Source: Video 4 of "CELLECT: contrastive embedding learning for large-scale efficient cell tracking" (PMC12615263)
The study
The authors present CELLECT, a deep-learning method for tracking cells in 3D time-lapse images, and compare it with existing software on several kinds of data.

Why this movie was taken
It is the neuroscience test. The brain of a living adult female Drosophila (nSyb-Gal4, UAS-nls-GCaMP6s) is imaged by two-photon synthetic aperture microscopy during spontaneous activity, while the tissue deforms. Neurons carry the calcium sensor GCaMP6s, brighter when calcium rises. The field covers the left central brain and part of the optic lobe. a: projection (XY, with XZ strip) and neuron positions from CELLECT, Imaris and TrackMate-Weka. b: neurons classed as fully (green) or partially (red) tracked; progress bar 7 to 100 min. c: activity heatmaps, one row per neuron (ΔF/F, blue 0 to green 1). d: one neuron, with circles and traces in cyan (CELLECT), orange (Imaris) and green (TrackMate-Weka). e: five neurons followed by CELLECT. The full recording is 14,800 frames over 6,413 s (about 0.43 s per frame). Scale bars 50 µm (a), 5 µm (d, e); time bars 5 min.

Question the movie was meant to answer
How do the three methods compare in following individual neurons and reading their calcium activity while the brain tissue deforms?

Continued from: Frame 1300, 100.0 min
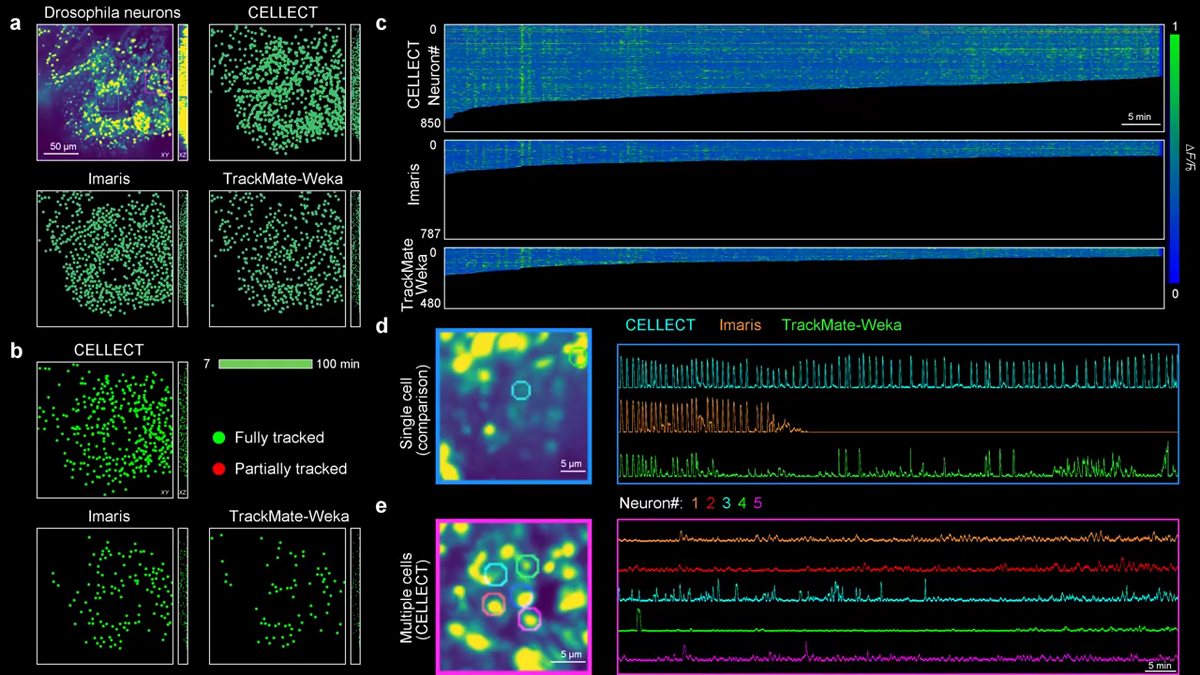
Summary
Neurons of the fly's left central brain and part of its optic lobe report calcium from their nuclei. Firing probably admits calcium through voltage-gated channels, and its spread to the nucleus brightens GCaMP6s, so the signal follows bouts of activity rather than single spikes. Most neurons acted separately, apart from strong shared ΔF/F rises near 11 and 12 min and weaker shared bands before 7 min, at 24 to 27 min and near 74 to 75 min. Mean ΔF/F crept upward from about 67 min.

The singled-out neuron was a persistent burster, with about 84 surges seen both as flashes of its nucleus and in CELLECT's trace. It surged about every 50 seconds early on, weakened until about 36 min, recovered, slowed to gaps of up to two minutes around 55 to 66 min, sped up again, paused once for over two minutes near 82 min, and was still bursting strongly at 100 min. This reversibility favours fluctuating drive or excitability over run-down.

The tissue deformed unevenly: the burster and its nearest neighbour were carried about 17 µm while some nuclei within the same small field moved less than 3 µm. Close neighbours differed in activity: neuron 3 made clear transients until 58 min and doubtful ones after 90 min, and the others mostly fluctuated weakly. Neuron 4's only plateau, near 10.5 min, probably came from a bright nucleus at the rim of its circle.

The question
CELLECT followed the most neurons and gave the singled-out cell a continuous bursting record. By 100 min it kept roughly 430 heatmap rows, against about 120 for Imaris and fewer than 100 for TrackMate-Weka. For the singled-out cell the image itself gives a check: its flashes fell within about 1 µm of CELLECT's general path from start to end, despite the 17 µm displacement. Imaris missed a surge near 21 min, left for a neighbouring nucleus from about 32 min, and was flat after 38.5 min, which is false silence. TrackMate-Weka recorded surges when its circle overlapped (near 44, 45, 47, 68, 70 and 72.6 min), missed others when it hopped away, and probably read other neurons after 79 min. Errors may come most easily while the cell is quiet and its nucleus nearly vanishes, leaving a neighbour as the nearest visible target; CELLECT itself slid briefly toward a neighbour at 66 min. The answer remains partial: one example was chosen, no independent ground truth covers the population, "fully tracked" does not prove correct identity, and neuron 4's plateau suggests that a correctly held circle can still pick up a neighbour's calcium.

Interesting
The singled-out neuron's minute-scale bursting persisted for over 90 minutes with variable intervals and was not clearly time-locked to the population's mean activity. It could be an intrinsic oscillator or receive rhythmic input from a few partners. I am confident of the rhythm but not its cause. Patch recording while blocking synaptic transmission, with the cell type identified, would distinguish these.

Raw brightness of the projection rose nearly threefold from 7 to 100 min, unevenly across the field, while mean ΔF/F rose only modestly, mainly after 67 min. Resting calcium could be climbing, perhaps from prolonged imaging or a failing preparation, and a moving ΔF/F baseline would hide most of it; new depths entering the volume or display scaling could also contribute. I am unsure. A calcium-insensitive nuclear marker and varied laser power would test this.

The synchronous rises near 11 and 12 min were not matched later, and the raw projection shows no equally clear flash. They could mark a bout of movement or arousal, since walking raises activity across the fly brain (PMC10168698), or a shift in depth that altered many signals at once. Recording behaviour alongside a motion-control fluorophore, then repeating across flies, would test it.

